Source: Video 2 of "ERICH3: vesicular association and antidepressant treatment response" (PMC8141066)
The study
The authors characterise ERICH3, a little-known protein whose gene came up in genetic studies of blood serotonin and response to antidepressants. They ask which cells and protein forms express it, which proteins it binds, and whether it affects serotonin in cultured cells.

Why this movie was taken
It is the control for a live-imaging experiment in which mCherry-tagged ERICH3 was co-expressed with GFP-tagged clathrin heavy chain (GFP-CLTC). Here, living SK-N-SH human neuroblastoma cells co-express mCherry alone (empty vector, no ERICH3 attached) and GFP-CLTC. Green should be GFP-CLTC, reporting clathrin heavy chain, and red should be mCherry; this colour assignment is inferred from the tags, as the video's caption does not give it. Yellow would mean green and red overlap. Single panel, 512 by 512 pixels, 100 frames. The frame interval, total duration and scale are not given; the related still figure is listed at x100 magnification. No clock or scale bar is visible in the frames supplied.

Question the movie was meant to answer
When mCherry is not fused to ERICH3, where are the red and green signals in the living cell, do they overlap, and how do they move over time?

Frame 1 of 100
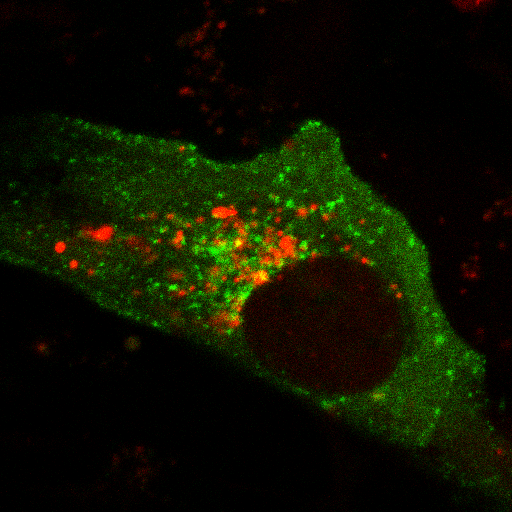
Clathrin heavy chains assemble in threes into triskelia, which build coats that bud vesicles from the plasma membrane, trans-Golgi network and endosomes, then return to the cytosol for reuse. This neuroblastoma cell shows that arrangement: GFP-CLTC forms a cytosolic haze, small puncta along the cell margin that are probably coated pits and vesicles, and a dense cluster beside the nucleus, where Golgi and endosomes usually gather. The nucleus nearly lacks GFP-CLTC, as expected for an assembly too large to diffuse through nuclear pores.

Unfused mCherry has no known clathrin-binding partner, so it sets the baseline for overlap when ERICH3 is absent. Free mCherry is small enough to spread through cytosol and nucleus, and it does: a thin pool fills both, well above the level outside the cell, and in total holds more signal than the bright bodies. Its brightest signal sits in round or clumped bodies near the nucleus. These are probably lysosomes or autolysosomes, since mCherry stays fluorescent inside lysosomes in other cells [PMC3931630], although aggregates or autofluorescence remain possible. Fainter bodies lie outside this cell, probably in neighbours without detectable GFP-CLTC, and some of those have almost no diffuse mCherry, which favours autofluorescence for part of the body signal.

The two proteins mostly occupy separate, interspersed structures. They coincide at a few spots against the nucleus, where crowded organelles may simply fall within one optical spot. Whether these spots travel together needs later frames.

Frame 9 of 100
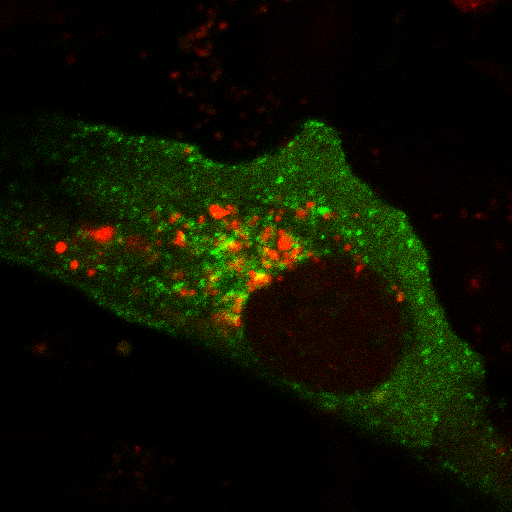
The cell is moving small clathrin carriers quickly while its largest mCherry bodies barely move. Away from the nucleus, an elongated row of GFP-CLTC puncta gathers by frame 4 into one compact spot that persists to frame 9. This is probably clathrin-bearing endosomes or Golgi-derived carriers clustering, or a tubular one rounding up or turning. Puncta along the margin also change pattern while the cell outline holds, as expected if coats assemble and disassemble, though sideways movement or focus could do the same.

The big round mCherry bodies in the cell's arm stay put, as large, crowded lysosomes often do, although aggregates would too. Bodies beside the nucleus shift and separate slightly, so that cluster holds several distinct bodies.

Overlap is inconsistent: one coincident spot in the perinuclear cluster loses its clear overlap, while the patch against the nucleus keeps it. With no visible shared travel, this favours crowding over binding, but the lasting patch could still be one mixed compartment.

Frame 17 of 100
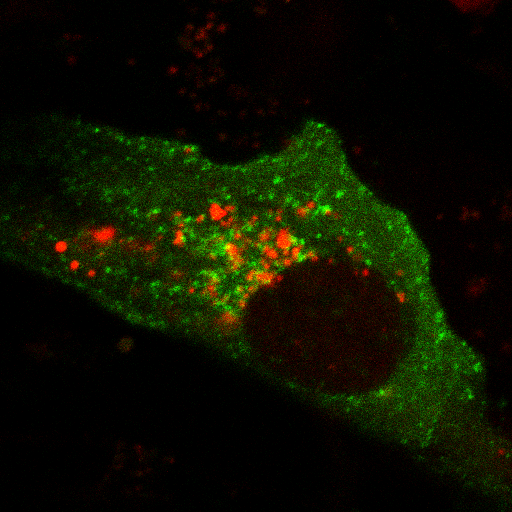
The mixed patch against the nucleus is coming apart, which weakens the idea that it was a single compartment holding both proteins. GFP-CLTC overlap there fades gradually over the interval, while the mCherry bodies remain as a short row along the nuclear edge. Lower on the same side, a strip of mixed signal breaks up too, leaving small spots by the nucleus and a blurred mCherry body that has probably shifted partly out of focus. Clathrin-bearing membranes and mCherry bodies therefore probably only lay side by side here, although clathrin leaving a shared membrane would look similar.

The clathrin cluster out toward the cell's far margin persists but loosens and changes shape. Its mCherry neighbours stay alongside without merging, so lasting proximity need not mean binding. The large mCherry bodies in the arm still hardly move, and a small one beside the nucleus only creeps along its edge. Unfused mCherry still shows no clear travel with clathrin.

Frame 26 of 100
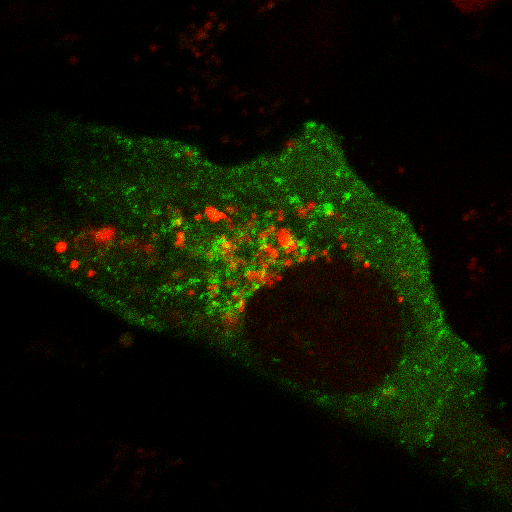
One of the largest mCherry bodies, at the edge of the perinuclear cluster, changes shape abruptly. It is compact until frame 22, barely longer than wide, then between frames 22 and 23 becomes about twice as long as wide with a tapered end, which persists. Its centre jolts by about a quarter of its length and then mostly settles back. A soft membrane-bound lysosome or autolysosome tugged by motors could do this, and so could several touching bodies sliding past one another, or one turning. A rigid round aggregate fits poorly. The arm's large bodies still do not move.

The clathrin cluster toward the far margin tightens again by about frame 20, so its earlier loosening was reversible, as expected for a group of carriers or endosomes that rearranges. From about frame 18 the small mCherry spot at its edge comes to overlap it, and GFP-CLTC at that spot roughly doubles by frame 26.

Overlap keeps changing partners. Within the cluster, an mCherry body fades, probably leaving focus, while GFP-CLTC remains nearby. At the cluster's outer edge, GFP-CLTC comes to coincide with another small mCherry spot and is still there at frame 26. None of these pairs shows clear joint movement, so chance proximity remains the likelier explanation.

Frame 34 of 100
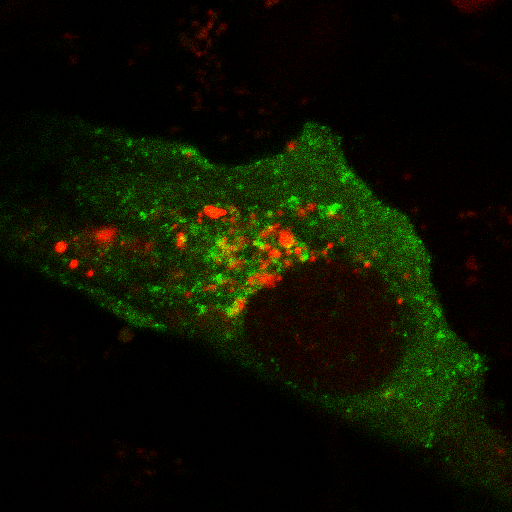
The large mCherry body at the edge of the perinuclear cluster keeps the tapered shape it has taken, nearly twice as long as wide through to frame 34, without leaving its place. Its new form is therefore stable over this interval, as would suit an organelle held under tension or several bodies now lying end to end. The arm's bodies remain still.

Clathrin and mCherry keep trading neighbours. The coincidence at the cluster's outer edge peaks at about frame 27 and comes apart by frame 33, leaving a weak mCherry spot with little GFP-CLTC, so that pairing was temporary. Along the nuclear edge, where the mixed strip broke up earlier, a mixed strip returns by about frame 29 and shortens by frame 34. Even there, mCherry lies mainly against the nucleus and GFP-CLTC mostly on the outer side, as expected for two adjacent compartments, though some shared membrane cannot be excluded.

The far-margin clathrin cluster still overlaps the small mCherry spot at its edge, but the two move independently: the cluster's centre slides several pixels outward, past the spot, while the spot holds its place. Contact between them therefore probably reflects neighbouring organelles rather than binding.

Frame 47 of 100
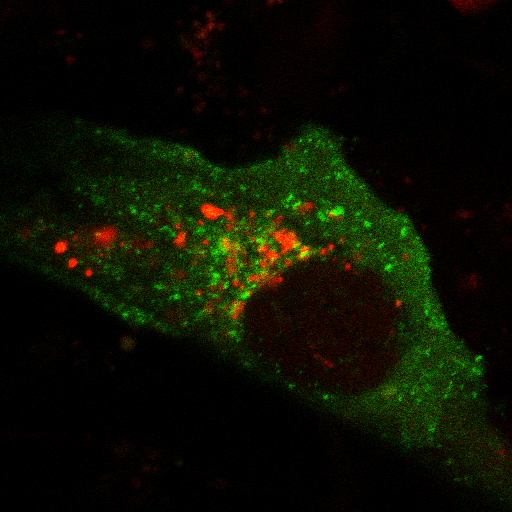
The cell moves one small mCherry body along the nuclear edge in a stop-and-go pattern typical of lysosomes on microtubules. It sits nearly still until about frame 43, creeps, then makes most of its move toward the perinuclear cluster between frames 46 and 47, with no GFP-CLTC visibly riding along. A motor such as dynein could pull it, though its track is not seen. Within the nuclear outline, where faint mCherry spots have flickered since the early frames, a brighter one appears by about frame 41, and they form a short streak by frame 47. Cytoplasmic bodies drifting over, under or into a fold of the nucleus probably explain them.

Overlap changes partners again. A GFP-CLTC spot beside the big perinuclear mCherry body becomes mixed by about frames 43–45 and stays so, while the strip along the nucleus loses much of its GFP-CLTC, leaving mostly mCherry. The far-margin clathrin cluster keeps overlapping the small, stationary mCherry spot on its edge, now a long-lasting contact but still without joint travel. The large body at the cluster's edge remains tapered. The arm's bodies remain still, so mobility varies between mCherry bodies.

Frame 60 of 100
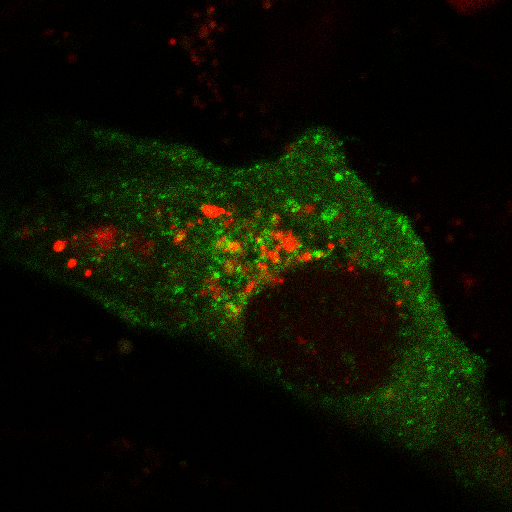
The far-margin clathrin cluster leaves behind the small mCherry body it had overlapped since about frame 18, the clearest test of binding so far. Between frames 47 and 49 GFP-CLTC shifts inward by about its own width, while the mCherry body stays where it was, now on the outer side, and vanishes by frame 53. Carriers regrouping would explain this; a clathrin coat fixed to the mCherry body would not. At the cell margin, an mCherry body that had lain against clathrin since the start likewise disappears by about frame 55, while the clathrin remains.

The mixed spot beside the big perinuclear mCherry body also resolves into neighbours. It lengthens around frame 51, and by frames 56–60 it is a short row, with mCherry bodies nearer the cluster and GFP-CLTC mainly at the far end.

Elsewhere near the margin, a GFP-CLTC spot holds its place and becomes brighter and more compact by frame 60. Growing coat, converging carriers or a shift in focus could all do this.

Within the nuclear outline, the mCherry streak gives way to separate spots, and about twenty faint GFP-CLTC puncta now lie there too, twice the early number. Because clathrin should be largely excluded from the nucleus, this supports cytoplasm or cell surface over or under it coming into focus. The arm's bodies remain still.

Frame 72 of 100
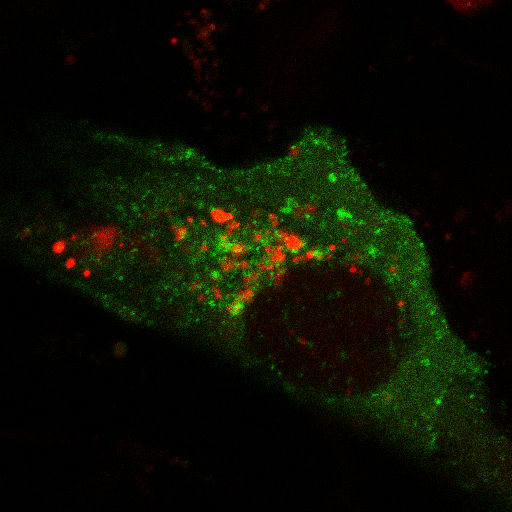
The large mCherry body at the edge of the perinuclear cluster makes its longest move so far, after earlier changing shape almost in place. It holds position until about frame 70, then shifts by nearly half its length toward the nucleus by frame 72, while its neighbours and the arm's bodies barely move. That suggests local pulling, probably by a motor, rather than whole-cell drift. No GFP-CLTC visibly travels with it.

GFP-CLTC builds up in a patch against the nucleus at the cluster's lower end, becoming compact by frames 70–72. Clathrin carriers gathering there or a focus shift could explain this. An mCherry body lies beside it with some overlap at the border.

In the row beside the big perinuclear body, overlap returns around frames 66–68, then separates into neighbouring spots, again favouring crowding over binding. The bright GFP-CLTC spot near the margin persists, dimmer by frame 72, as might fit an endosome or clustered coats. A mCherry body near the cell's concave edge sharpens without recruiting obvious clathrin.

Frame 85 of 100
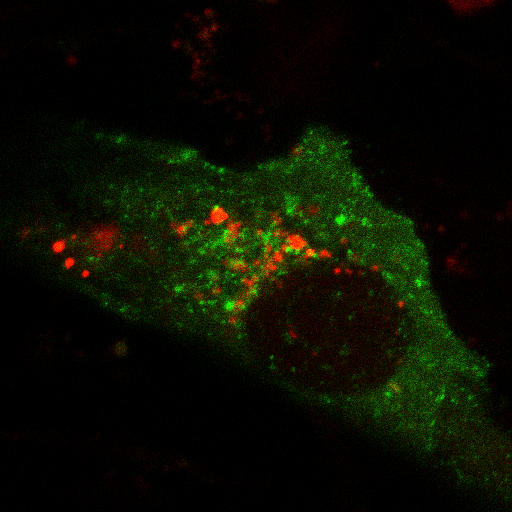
The cell pulls small mCherry bodies toward the perinuclear cluster while its large ones end near where they began. A body on the nuclear edge holds still until about frame 76, steps toward the cluster by frame 79, then slips slightly back, with no GFP-CLTC visibly riding along. This supports stop-and-go motor transport. The row beside the big perinuclear body also closes up as its outer mCherry bodies draw inward.

The large body at the cluster's edge goes further before it turns back: its shift peaks at frame 74, at about its own length, then reverses. By about frame 82 it has recovered roughly two thirds of that distance and is nearly round, so this was a brief tug with incomplete recoil rather than sustained transport. A small GFP-CLTC spot appears on its outer rim from about frame 76 and stays through frame 85, keeping to the rim as the body settles back. In other cells clathrin and AP-2 are recruited to autolysosomes to bud tubules [PMC7773396], but a docked carrier would look the same.

Against the nucleus, the GFP-CLTC patch stretches into a mixed strip with mCherry, then is compact again on the outer side by frame 85. That rearrangement still favours neighbouring compartments over binding.

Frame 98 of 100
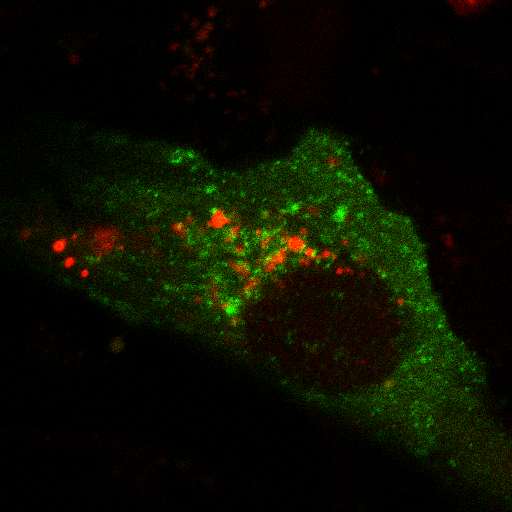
The cell moves one mCherry body out of a long pause. It stays at the concave edge until frame 93, then crosses into the adjoining lobe toward the far margin: about two thirds of the distance is covered in the single step to frame 94, and it slows to a near stop by frame 98. No GFP-CLTC visibly accompanies it, so a motor is probably carrying an organelle that lacks a clear clathrin coat. The arm's bodies remain still.

Beside the big perinuclear mCherry body, a small one closes in until they nearly touch at frames 92–94, then separates again by frame 97 with GFP-CLTC between them. Brief contact without fusion would explain this.

The brighter mCherry spot within the nuclear outline vanishes between frames 93 and 94, which suits a cytoplasmic body leaving focus better than a fixed nuclear structure.

A GFP-CLTC spot stays on the rim of the large body at the cluster's edge and keeps its place there through the body's small shifts. This weakens the passing-carrier idea, although the shifts are too short to prove attachment. GFP-CLTC also gathers again in the patch against the nucleus, with mCherry mostly beside it. None of the mCherry bodies that travel far here carries visible clathrin.

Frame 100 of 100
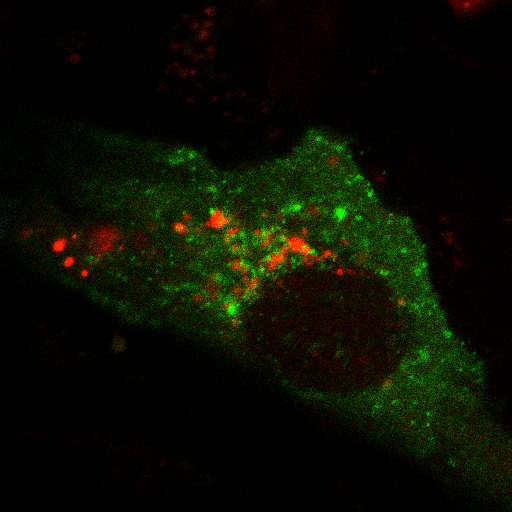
The cell packs the perinuclear organelles closer without clearly joining the two proteins. The small mCherry body beside the big perinuclear one stands clear of it at frame 99, with GFP-CLTC in the gap, then closes that gap in one frame until they look continuous at frame 100. The pair nearly touched around frames 92–94 and parted, so another brief contact is as likely as docking or the start of fusion, and the movie ends too soon to decide. GFP-CLTC now lies mainly along the far edge of the pair, as expected for a neighbouring compartment.

The mCherry body that crossed the lobe has paused near the far margin, consistent with stop-and-go transport. GFP-CLTC keeps its spot on the rim of the large body at the cluster's edge and its compact patch against the nucleus, while the arm's bodies remain still.

For this control cell, mCherry without ERICH3 is brightest in probable lysosomes over a diffuse pool. Its bodies sit on GFP-CLTC peaks no more often than nearby positions chosen at random, roughly one in seven. That chance overlap is the baseline ERICH3-mCherry must exceed, preferably with sustained shared movement.

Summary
Clathrin cycles between cytosol and coats that bud vesicles from the plasma membrane, Golgi and endosomes. In this cell, GFP-CLTC forms a cytosolic haze, marginal puncta and a perinuclear cluster throughout. mCherry spreads thinly through cytosol and nucleus, as a small free protein can, and is brightest in bodies that are probably lysosomes or autolysosomes.

Clathrin puncta rearrange continually. A far-margin cluster compacts by frame 4, then loosens and tightens, and between frames 47 and 49 shifts inward, away from a small mCherry body it had overlapped. The large mCherry bodies in the arm hardly move, whereas a large one at the edge of the perinuclear cluster changes shape abruptly between frames 22 and 23, stays tapered, is tugged toward the nucleus with a peak at frame 74, then recoils part-way and rounds up. Small mCherry bodies pause and jump: one steps along the nucleus, mostly between frames 46 and 47, and another leaves the concave edge after frame 93 and crosses a lobe by frame 98. This is probably motor transport along microtubules. At frame 100 a small perinuclear body touches the big one, without a clear merger of mCherry and clathrin compartments.

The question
The movie largely answers it for this cell. GFP-CLTC lies in cytosol, puncta and perinuclear membranes; mCherry is diffuse plus bodies beside the nucleus and in the arm. Overlap is no more than chance: 12–20% of mCherry bodies sit on a local GFP-CLTC peak, against 13–15% of random positions nearby, and after removing broad haze the pixel correlation is about 0.05. The same measures in the companion movie with mCherry-ERICH3 give 75–83% and about 0.77, so the control behaves as a negative control should. Contacts are mostly temporary or move independently: the nuclear-edge patch loses much of its GFP-CLTC by frame 17, the spot mixed from about frames 43–45 resolves into neighbours by frames 56–60, and the far-margin clathrin cluster leaves its mCherry neighbour behind. mCherry bodies that travel far carry no obvious GFP-CLTC. Lasting exceptions are a faint dual-signal body below the nucleus, a body at the cluster's outer edge that carries patchy GFP-CLTC in most frames, and a late rim spot. One cell per condition in one optical plane, with display-scaled images and no frame interval, cannot exclude weak interaction.

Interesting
1. A GFP-CLTC spot stays on the rim of the large mCherry body from about frame 76 to 100 and keeps to it through small shifts. In other cells, clathrin and AP-2 help tubules bud from autolysosomes [PMC7773396], so this could be a lysosomal coat. Confidence is low, because a docked endosome fits too. LAMP1 and AP-2 labelling with super-resolution or correlative electron microscopy would test it.

2. The faint dual-signal body below the nucleus persists and shifts only slightly. A similar body lies outside the cell, where GFP-CLTC is not evident, so lipofuscin-like autofluorescence is plausible. Fainter mCherry-channel bodies also occur in neighbours with almost no diffuse mCherry. Confidence is moderate. Untransfected cells and spectral imaging would test it, and would show how much other mCherry-channel signal is autofluorescence.

3. One large arm body turns from compact to broad and diffuse, losing brightness steadily from about frame 30. Leaving focus is likelier than swelling or leaking, because a small neighbour sharpens meanwhile, the arm's GFP-CLTC haze dims, and GFP-CLTC puncta within the nuclear outline more than double as that outline narrows. Confidence is moderate. Z-stacks with LysoTracker and a galectin-3 damage reporter would distinguish these.

